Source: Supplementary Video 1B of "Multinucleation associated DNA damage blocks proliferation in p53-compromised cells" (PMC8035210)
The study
The authors disturb mitosis with drugs in human RPE1 cells, then follow single newborn cells to compare how different abnormal nuclear shapes relate to DNA damage signalling and cell cycle progress.

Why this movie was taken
It belongs to a set of three comparing mitotic exit after control (DMSO), CENP-E inhibitor (GSK923295), or CENP-E inhibitor then Aurora B inhibitor. This one is probably CENP-E inhibitor alone for 24 h, washed out before imaging; its own legend was not available. Cells express H2B-RFP (DNA) and 53BP1-GFP (a DNA damage response protein that gathers in foci at damage sites). Four panels: two fluorescence channels on top, widefield lower left, merge lower right. The supplement lists 53BP1-GFP top left and H2B-RFP top right, but the merge colours suggest the reverse (top left red, top right green). 25 frames, clock 00:00 to 12:00 (hours:minutes), about 30 min apart; 40x objective. Scale bar length not stated for the movie.

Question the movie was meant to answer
After a cell leaves mitosis, what do its nuclei look like, and do 53BP1 foci appear or change over time?

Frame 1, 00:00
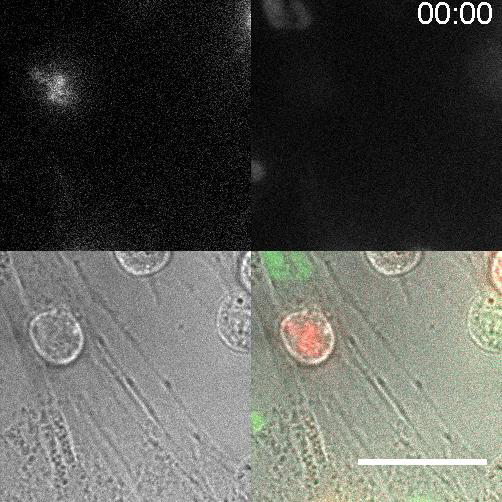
A human RPE1 cell is held in mitosis, probably because its chromosomes have not all aligned. CENP-E is a kinesin that carries chromosomes stranded near the spindle poles along microtubules to the equator. When it is blocked, those chromosomes keep the spindle checkpoint active and delay anaphase; in HeLa cells, alignment and anaphase resume within about 30 minutes of washout (PMC4673239). The cell should then segregate its DNA, rebuild nuclear envelopes and enter G1. The movie asks whether the resulting nuclei are normal, and whether 53BP1 gathers at damaged DNA inside them. In other work, CDK1 and PLK1 phosphorylate 53BP1 and keep it off breaks until late mitosis (PMC6751209), so foci are expected only afterwards.

Here the cell has rounded up, and its H2B signal is an irregular, compact mass with a fainter extension toward one edge. That fits condensed chromosomes with some lying off the main group, although the blur rules out identifying a plate or poles. I assign H2B to this channel because it marks the condensed chromatin. The other channel, 53BP1, gives only a faint diffuse haze over this cell, so it probably carries a little reporter, and no focus; it fills interphase nuclei or nuclear lobes nearby. Several neighbours are also rounded, consistent with a population arrested in mitosis, though rounding alone does not prove it.

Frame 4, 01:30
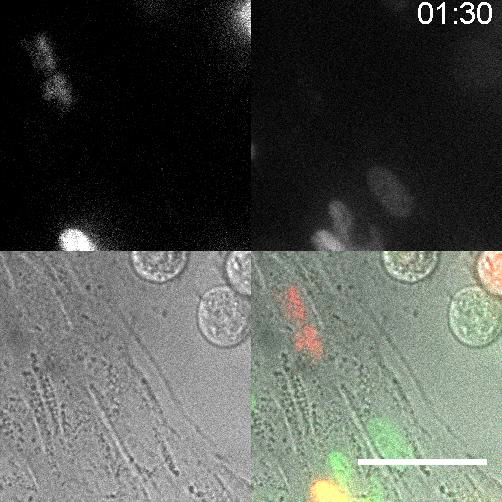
The cell has left mitosis, and its chromatin is probably being repackaged into two G1 nuclei or two lobes of one. By 00:30 it had already begun to flatten, as cells do when Cdk1 activity falls and the rounded cortex relaxes, while its H2B mass was broader and lobed. At 01:00 H2B lay in two adjoining masses, now stretched end to end with only a narrow gap. Sister nuclei after an anaphase that fell between frames could look like this. However, in the companion control movie two daughter nuclei had moved about two nuclear lengths apart within an hour of separating, whereas these stay nearly in contact and no cell boundary is resolved between them. A cell that slipped out of mitosis, or failed cytokinesis, with divided chromatin is at least as likely.

Both masses stay uneven: a faint prong juts from one side of the upper one, and the lower one is notched. Chromosomes that lagged or lay apart from the main group may have been enclosed as lobes, though ongoing decondensation could look similar.

53BP1 is barely detectable: a trace lies over the lower mass and no focus shows in either, whereas neighbouring nuclei are clearly filled. Low reporter expression could explain this, so missing foci do not yet mean undamaged DNA.

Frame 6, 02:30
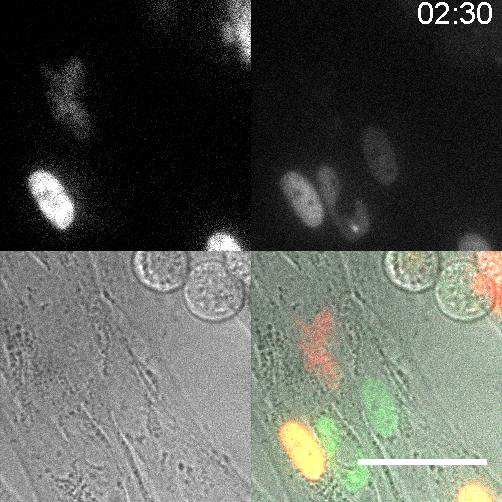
The newborn chromatin keeps loosening as the cell settles into G1, and it now looks more like one lobed nucleus than two separate sisters. The H2B masses become dimmer and more diffuse, as expected if decondensing chromatin spreads the same histones over more area, although focus or bleaching could contribute. The narrow gap between them is still there at 02:00 but gone at 02:30, leaving a continuous outline forked by the side prong of the upper mass. This favours a cell that exited mitosis without fully separating its DNA, though two nuclei overlapping in widefield could look the same.

The cell still shows hardly any 53BP1 above background, so its damage state remains unreadable. A neighbour with a misshapen nucleus or nuclear lobe does carry a bright 53BP1 focus, seen at both 02:00 and 02:30. That persistence fits a stable damage site, but the nucleus was moving in from the edge of view, so when the focus formed is unknown.

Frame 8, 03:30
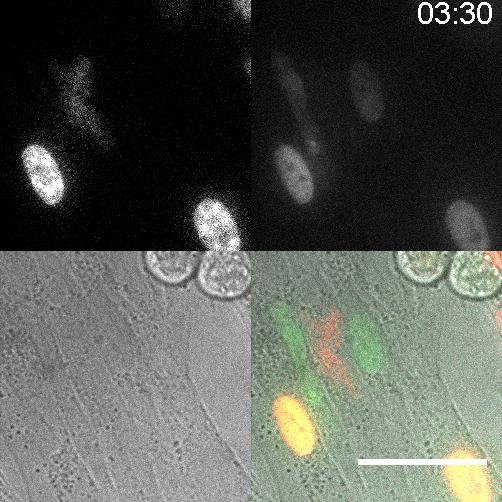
The neighbour with the 53BP1 focus is probably migrating, and its abnormal nucleus is being pulled out along its path. At 03:00 its two lobes still lay beside a normal oval nucleus, linked by a faint curved strand. By 03:30 the leading lobe has travelled more than a nuclear length and stretched into a long spindle, with a thin tail trailing back to the focus. This suggests that the lobes I had treated as possibly separate belong to one connected nucleus, though half-hour gaps leave some doubt. The focus persists but looks dimmer, which could mean 53BP1 release or a shift out of focus.

The newborn cell's nucleus keeps its forked outline while its lower lobe tapers, so the lobed shape is outlasting early decondensation. It still shows no 53BP1. Several neighbours show 53BP1 with no visible H2B, so the two reporters vary independently, and low expression remains a plausible reason for the missing signal.

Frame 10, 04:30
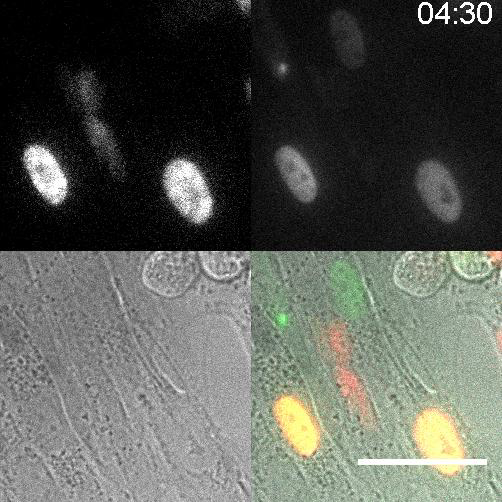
The newborn cell is probably elongating as it spreads in G1, drawing its nucleus out along the axis its neighbours share. The main H2B outline straightens by 04:00, leaving the fork only as a faint side prong on the upper part, and by 04:30 it has two lobes end to end, joined at a narrow waist. Cytoskeletal forces pulling on a soft, irregular nucleus could do this. The waist lies between lobes much like those seen just after mitotic exit, which reopens the case for two overlapping nuclei. The cell still shows no clear 53BP1.

The migrating neighbour carries its 53BP1 focus along at the nucleus's trailing end, and the thin tail is no longer visible. The focus is compact at 04:00 and brighter at 04:30, so the earlier dimming was more likely defocus than 53BP1 release. A persistent damage site travelling with its chromatin fits best.

One rounded neighbour loses its sharp rim and becomes irregular, perhaps beginning to flatten out of mitosis.

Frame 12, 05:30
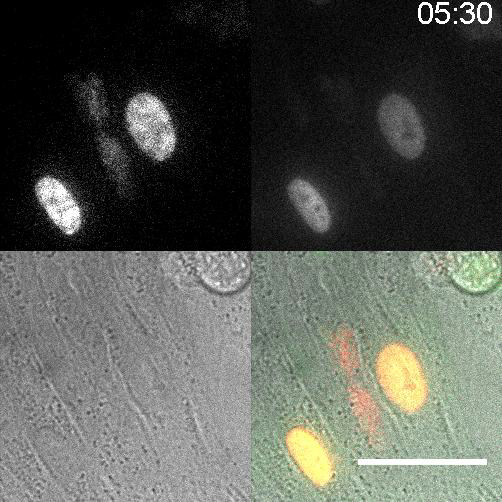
The newborn chromatin now resolves into two masses, which favours two nuclei over one lobed nucleus. The waist thins by 05:00, and by 05:30 a narrow gap lies between tapered H2B masses, perhaps because nuclei that had overlapped slid apart as the cell or cells spread. This weakens my 02:30 reading of incomplete DNA separation, although a thin bridge could be too dim to see, and one binucleate cell remains possible. Faint, diffuse 53BP1 is beginning to show over the upper mass and its dim side prong, as expected if a newly built nucleus imports or makes the reporter. It holds no focus, and the lower mass is still too weak to judge.

The two neighbours expressing both reporters glide in opposite directions along the shared axis, one by about a nuclear length, consistent with aligned, motile RPE1 cells. Their smooth oval nuclei hold diffuse 53BP1, darker where nucleoli probably lie, with no bright foci.

The cell with the persistent focus carries it to the edge of view at 05:00 and is gone by 05:30, so its repair cannot be followed. The irregular rounded neighbour loses its outline and turns granular; flattening or blebbing death could explain this.

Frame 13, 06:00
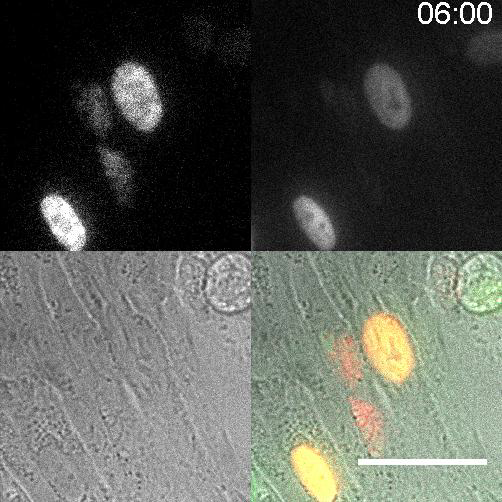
The newborn cell's two chromatin masses are holding apart, which further supports two nuclei. The gap between the H2B masses is slightly wider and darker than at 05:30, with no visible bridge. The lower mass looks shorter and keeps a tapered tip pointing toward its partner. That could be a trace of an earlier connection or simply the pull of a spreading cell. Whether the two nuclei share one cytoplasm remains unresolved. Faint, diffuse 53BP1 persists over the upper mass and the dim prong at its side, which suggests that the prong is a low-chromatin lobe of this nucleus. Neither mass shows a 53BP1 focus.

The larger neighbour glides past the upper nucleus by about half a nuclear length, keeping its smooth oval shape and diffuse, focus-free 53BP1. Most other cells shift together the opposite way, so stage drift may contribute to their apparent movement.

The granular neighbour again has a rounded rim, which now encloses a dim, diffuse H2B patch the size of a nucleus. A nucleus reforming in a cell that is flattening fits this better than death, though blebbing or continued arrest remain possible.

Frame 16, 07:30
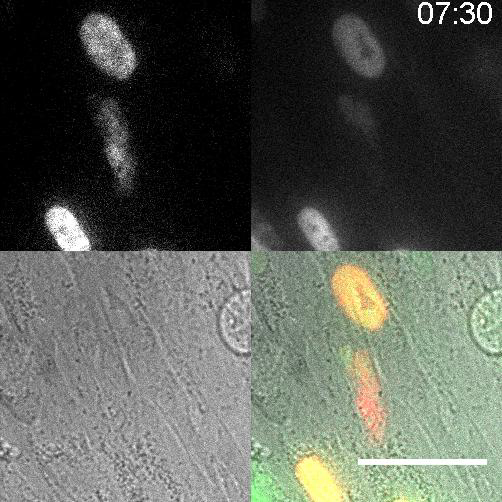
The newborn cell's two nuclei are probably sliding back into overlap, which argues against one lobed nucleus being pulled apart. The gap between the H2B masses is narrower at 06:30, and only a notch remains at 07:00. By 07:30 they form one continuous streak, about a fifth shorter than the pair at 06:30 and brightest near the join, where stacked chromatin would add its signals. Compaction or a connected, folding nucleus could look similar, and mobile sister cells or one binucleate cell both still fit.

Diffuse 53BP1 strengthens steadily over the upper nucleus, more than doubling since 06:00, without foci, so it gives no evidence of a damage site. It extends to one edge, over the dim H2B prong present since early G1, so it most likely fills a low-chromatin lobe of this same nucleus. The lower nucleus holds only a trace. Neighbouring nuclei do not brighten as strongly, so a change in imaging does not explain the rise; import or new reporter does.

The larger neighbour glides on past the pair, still without foci. The granular rounded neighbour fades by 06:30 and is gone by 07:00; its diffuse H2B patch outlasts the fading rim at 06:30, so flattening is likelier than death.

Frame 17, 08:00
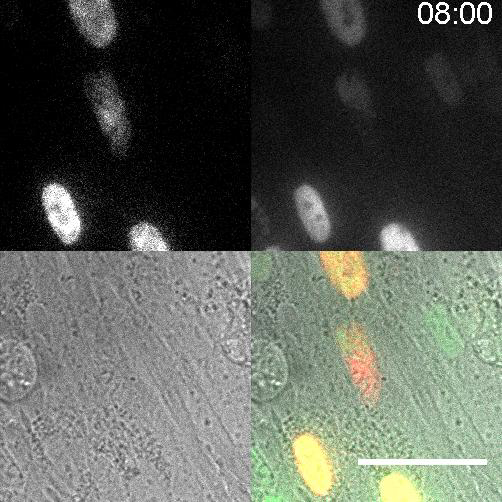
The newborn cell's two nuclei are probably sliding further over one another. Their joint H2B outline is shorter by about a sixth and stays brightest near the middle, where overlapping chromatin would add its signals. A single connected nucleus shortening or folding could look the same, so this interval does not separate the two readings.

Diffuse 53BP1 is stronger over the upper nucleus and its side lobe and has kept pace with them, while the lower nucleus stays almost dark. That further supports reporter held by this nucleus. The unequal filling of two neighbouring chromatin masses could mean unequal import, or sister cells with different reporter content. There is no focus, so the rise gives no sign of local damage.

Two neighbours with strong H2B and diffuse 53BP1, one just entering view, show no bright foci. The newborn cell and the strongly labelled nuclei near it shift the same way along the shared axis, but a rounded neighbour does not, so stage drift alone cannot explain the motion. That neighbour's rim gives way to an irregular granular outline, perhaps from flattening or blebbing. Another rounded cell appears at the opposite edge of view, either rounding up for mitosis or moving in.

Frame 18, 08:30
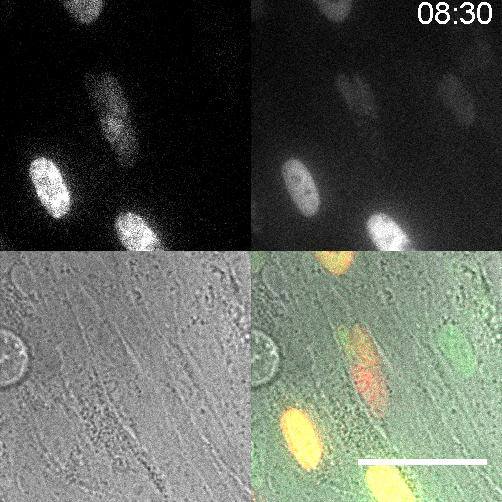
The newborn cell's two nuclei have probably stopped sliding together and eased slightly apart. Their joint H2B outline is more than a tenth longer, reversing the last interval's shortening, and a faint notch returns beside the brighter middle. Such back-and-forth suits two mobile, partly overlapping nuclei, but a flexible, lobed nucleus could do the same.

Diffuse 53BP1 over the upper nucleus now has a split outline, with one strip lying beyond most of the H2B. Faint H2B follows that strip, so it is probably the low-chromatin side lobe seen since early G1 rather than a separate nucleus. The overall 53BP1 level there has stopped rising. The lower nucleus holds only a trace of 53BP1, and neither shows a focus.

The three strongly labelled neighbours, still without bright foci, move one way along the shared axis by up to nearly half a nuclear length, while a dim 53BP1-positive nucleus moves the opposite way. Stage drift alone cannot explain this; independent migration of aligned cells fits better.

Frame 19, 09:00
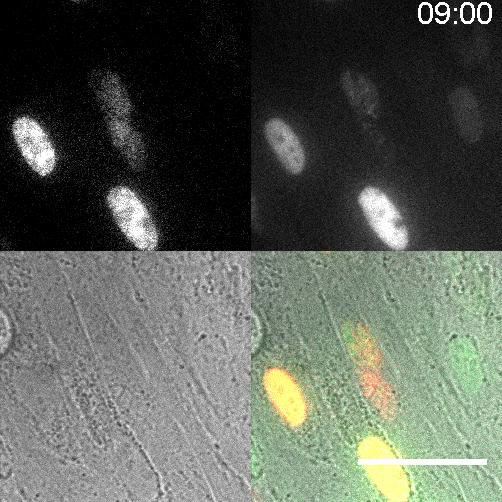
The newborn cell's two nuclei are probably easing further apart, continuing the reversal begun at 08:30. Their joint H2B outline lengthens by roughly another tenth, the notch deepens into a bend between an upper and a lower lobe, and the middle no longer stands out as brightly. Less stacked chromatin would explain all three, although a flexible, connected nucleus bending at its waist remains possible.

A small 53BP1 speck now stands out at the end of the upper nucleus nearest the join. It is well above the noise of empty areas, and the diffuse 53BP1 around it is no stronger than at 08:00, when no such speck could be seen. Reporter accumulation alone therefore does not explain it. It may be a first damage focus, but a shift in focus could have revealed it and one frame cannot show that it lasts. Diffuse 53BP1 also begins to show more clearly in the lower nucleus.

Two strongly labelled neighbours migrate the same way, one by about two-thirds of a nuclear length, while the dim 53BP1-positive nucleus again goes the opposite way, supporting independent motility. Their nuclei have dark patches that are probably nucleoli and no bright foci.

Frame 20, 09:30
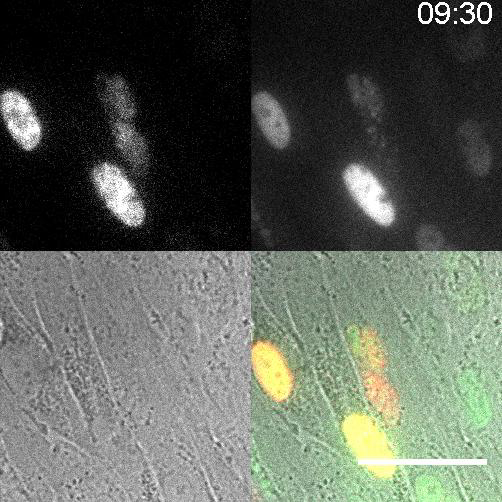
The newborn cell's chromatin is separating more clearly into two nuclei, with little further spreading apart. A sharp waist now divides the H2B signal into two rounded lobes, while their joint length stays about the same. Reduced overlap or a slight rotation of two nuclei could explain this, but a narrow connection at the waist cannot be excluded.

Several 53BP1 specks now lie around the join and in the lower nucleus. The speck seen at 09:00 at the end of the upper nucleus is still there, and at least two more stand clear of the noise. Recurrence in company makes these real foci, probably marking damage carried through or arising after the disturbed mitosis, although no second marker tests that. Upper-nucleus 53BP1 still includes the strip over its low-chromatin side lobe.

The two strongly labelled neighbours migrate on by over a third of a nuclear length, opposite to the dim 53BP1-positive nucleus. Neither shows a bright focus, though the larger one's diffuse 53BP1 is bright enough to hide small ones, and its nucleus is notched on one side.

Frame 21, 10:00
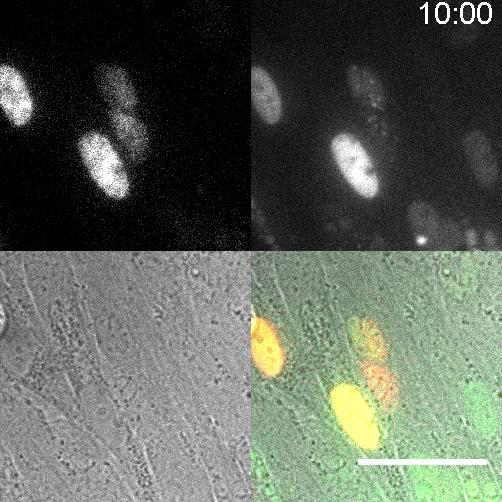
The newborn cell's chromatin is holding as two abutting nuclei, or a stable two-lobed nucleus. Both H2B lobes keep their waist and joint length, so the back-and-forth sliding has paused. 53BP1 foci persist around the join and are becoming clearer: about six now stand out. The one at the adjoining end of the upper nucleus has kept its place there since 09:00 and is gaining contrast against the diffuse signal. That favours 53BP1 building up at fixed chromatin sites, probably damaged DNA. The upper nucleus also keeps its side lobe filled with diffuse 53BP1.

A dim, 53BP1-positive nucleus moves further into view with a bright, compact focus at its trailing end, beside smaller 53BP1-positive bodies that could be nuclear fragments or lobes. That end was outside the view at 09:30, so the focus need not be new. It is unlikely to be the focus-bearing cell seen earlier, which left across the opposite edge.

The two strongly labelled neighbours migrate on by up to about half a nuclear length, still without bright foci.

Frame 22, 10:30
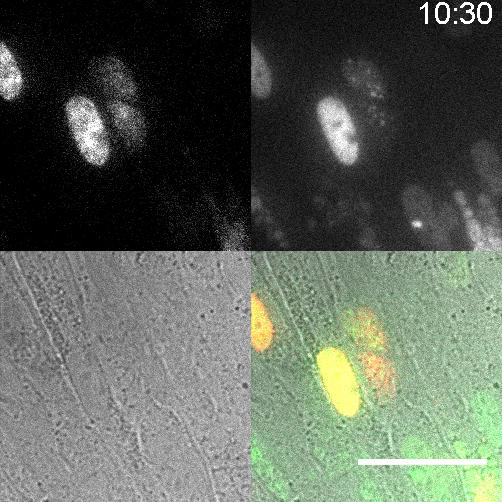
The newborn cell's two nuclei, or lobes, are still holding together while small 53BP1 foci become more convincing. Several distinct specks now lie in the half of the upper nucleus nearest the join and across the adjoining end of the lower one, a fourth consecutive appearance, and they have shifted with the H2B masses. The brightest, at the end of the upper nucleus, keeps strengthening. That favours chromatin-bound 53BP1 over noise, perhaps marking small damage sites, though their cause remains unknown. The H2B waist and joint length barely change. Faint H2B still covers the upper nucleus's side strip, consistent with a low-chromatin lobe.

The focus-bearing neighbour moves further into view with its compact focus still at its trailing end, consistent with a persistent lesion. The bodies beside it now extend into a long, blurred, lobed structure with H2B, so they probably belong to another irregular nucleus entering view, rather than fragments of this one.

The larger neighbour migrates about half a nuclear length alongside the pair, without bright foci.

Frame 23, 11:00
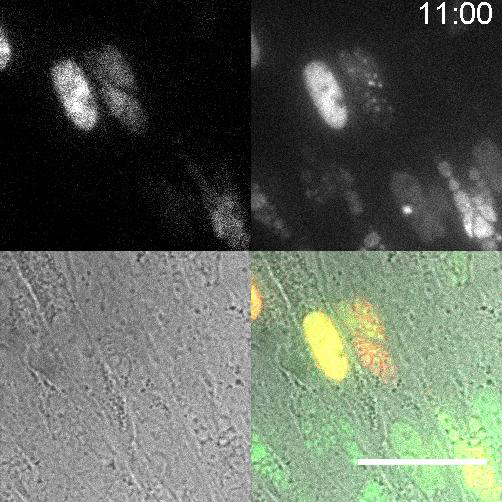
The newborn cell keeps its small 53BP1 foci through a fifth frame. They still cluster at the join and in the adjoining end of the lower nucleus, moving with the chromatin, which further supports small, persistent damage sites. The H2B lobes now meet along a thin, oblique dark line rather than a rounded waist. This favours two abutting nuclei, although a deep fold in one nucleus could look similar.

The irregular neighbour moves further into view and proves to be highly lobed or fragmented. Its 53BP1 fills a chain of rounded bodies leading to a crowded cluster, with H2B in the cluster and faintly along the chain. Scattered chromosomes enclosed separately after a disturbed mitosis would explain this, but continuity between bodies is unresolved. Other clustered 53BP1-positive bodies lack visible H2B, probably because of low expression.

The focus-bearing neighbour advances with its bright focus intact, so that lesion persists. The larger neighbour migrates just over half a nuclear length without bright foci.

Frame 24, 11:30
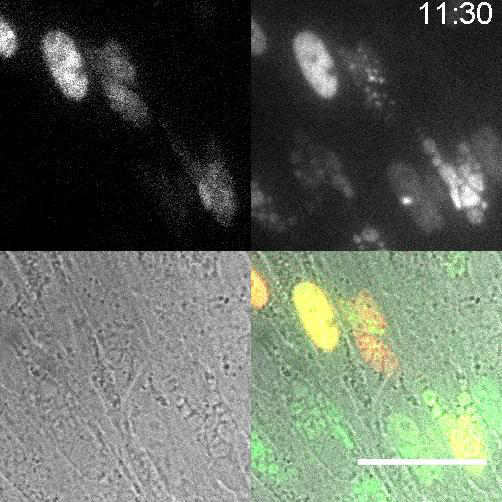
The newborn cell's small 53BP1 foci now look like stable structures. A bright focus and its companion in the adjoining end of the upper nucleus, and several weaker foci in the lower one, keep almost the same spacing as they shift with the chromatin. The brightest stands out from its surroundings clearly more than at 10:00, so 53BP1 has gone on gathering there. The foci's stability across the join suggests that the two nuclei, or lobes, moved together. Persistent damage sites probably hold the 53BP1, although other 53BP1 bodies are possible without a second damage marker.

The lobed neighbour, now almost wholly in view, keeps its chain and cluster of 53BP1-filled bodies as it moves, with small bodies also at its trailing end. That fits lasting nuclear fragmentation rather than brief blebbing.

The neighbour with the bright focus carries it partway along one edge of a long, dim nucleus, so my "trailing end" was probably wrong, unless two nuclei overlap. The larger neighbour glides nearly half a nuclear length, without bright foci.

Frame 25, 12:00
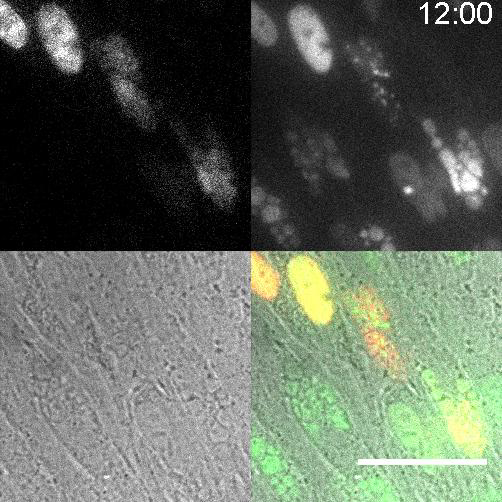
The newborn cell ends the movie in interphase with its chromatin still divided into two abutting nuclei, or two lobes of one, and its small 53BP1 foci intact. It is probably stretching along the shared axis: the joint H2B outline lengthens by roughly a tenth, and the lower mass narrows. The foci in that mass now string out lengthwise, while the bright pair near the join forms a short bar, so the "almost the same spacing" I described at 11:30 was not fixed. Chromatin deforming or rotating with the nucleus would explain this. The foci probably mark small damage sites. In the upper nucleus diffuse 53BP1 was readable from about 06:00 and as strong at 08:00 as at 09:00, yet no focus stood out before 09:00. Those foci therefore probably formed, or at least grew, hours after mitotic exit; in the lower nucleus the reporter was too weak to say.

The neighbour's large focus also persists. Several other neighbours show clearer clusters of rounded 53BP1-filled bodies, so severe nuclear lobing or fragmentation is common here, and it occurs without an obvious bright focus. The larger neighbour migrates over a third of a nuclear length; its nucleus is notched on one side, so even this regular-looking nucleus is not smooth.

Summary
CENP-E carries chromosomes stranded at spindle poles to the equator. Blocking it keeps the spindle checkpoint active; washing it out lets cells align and divide (PMC4673239). At 00:00 the cell is rounded, with condensed, irregular chromatin. It flattens from 00:30, and by 01:30 its H2B lies in two adjoining masses, the upper with a faint side lobe. Anaphase and cytokinesis were not seen.

The masses decondense and merge into a forked outline (02:30), separate by a narrow gap (05:30–06:30), overlap again (07:30–08:00), then abut through 12:00. Two mobile nuclei fit best, and one binucleate cell is likelier than two sisters: the masses never part by more than a narrow gap, whereas the companion control's sisters moved over three nuclear lengths apart by 02:00. One flexible lobed nucleus is not excluded, and the control sisters later touched again.

The cell carries only a trace of 53BP1 at first. Diffuse signal builds over the upper nucleus and its side lobe from about 05:30; foci appear from 09:00, multiply and brighten to 12:00. In other work, CDK1 and PLK1 keep 53BP1 off breaks until late mitosis (PMC6751209). Neighbours range from regular oval to severely lobed or fragmented nuclei.

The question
The movie answers it partly. The followed cell ends with two abutting, uneven nuclei or one two-lobed nucleus (04:30, 06:00, 10:00, 12:00). Small 53BP1 foci gather near the join: one clear at 09:00, about three at 09:30, six at 10:00 and around ten by 12:00. The brightest can be traced from 09:00 and gains contrast until about 11:30. In the upper nucleus the onset is not just reporter build-up, since diffuse 53BP1 was equally strong at 08:00; focus changes, and weak reporter in the lower nucleus, remain caveats. The companion control's daughters kept oval nuclei and gained no foci, though a neighbour there held two bright ones throughout. The foci probably mark damage, but without a second marker this is unproven. Neighbours show that abnormal shape and bright foci need not coincide, but their mitoses were not seen. One followed cell with an inferred treatment cannot link shape to damage or cell cycle progress.

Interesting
1. Small foci appear and grow hours after mitotic exit, near the join (09:00–12:00). Inherited lesions usually gather 53BP1 bodies at the onset of G1 (PMC5751214), so delayed damage, perhaps from nuclear strain or S-phase entry, is plausible. I am sure of the foci, fairly sure of their late growth, and unsure of the cause. Test with γH2AX staining, a PCNA reporter and cells selected for strong early 53BP1.

2. Fragmented neighbouring nuclei fill with 53BP1, often without a bright focus (11:00–12:00). Their envelopes may be intact enough to import and retain it, and severe misshaping may not require large lesions. The shape is clear, but the interpretation is moderate to weak, since bright diffuse signal could hide small foci. Test with an NLS reporter, lamin staining and γH2AX.

3. The two chromatin masses part and rejoin (05:30–09:30), and the upper one fills with 53BP1 hours before the lower. Nuclei moved within a binucleate cell, with unequal import, or motile sisters could do this. The movement and asymmetry are clear; their cause is uncertain. Test with a membrane marker, confocal stacks and microtubule or dynein inhibition.

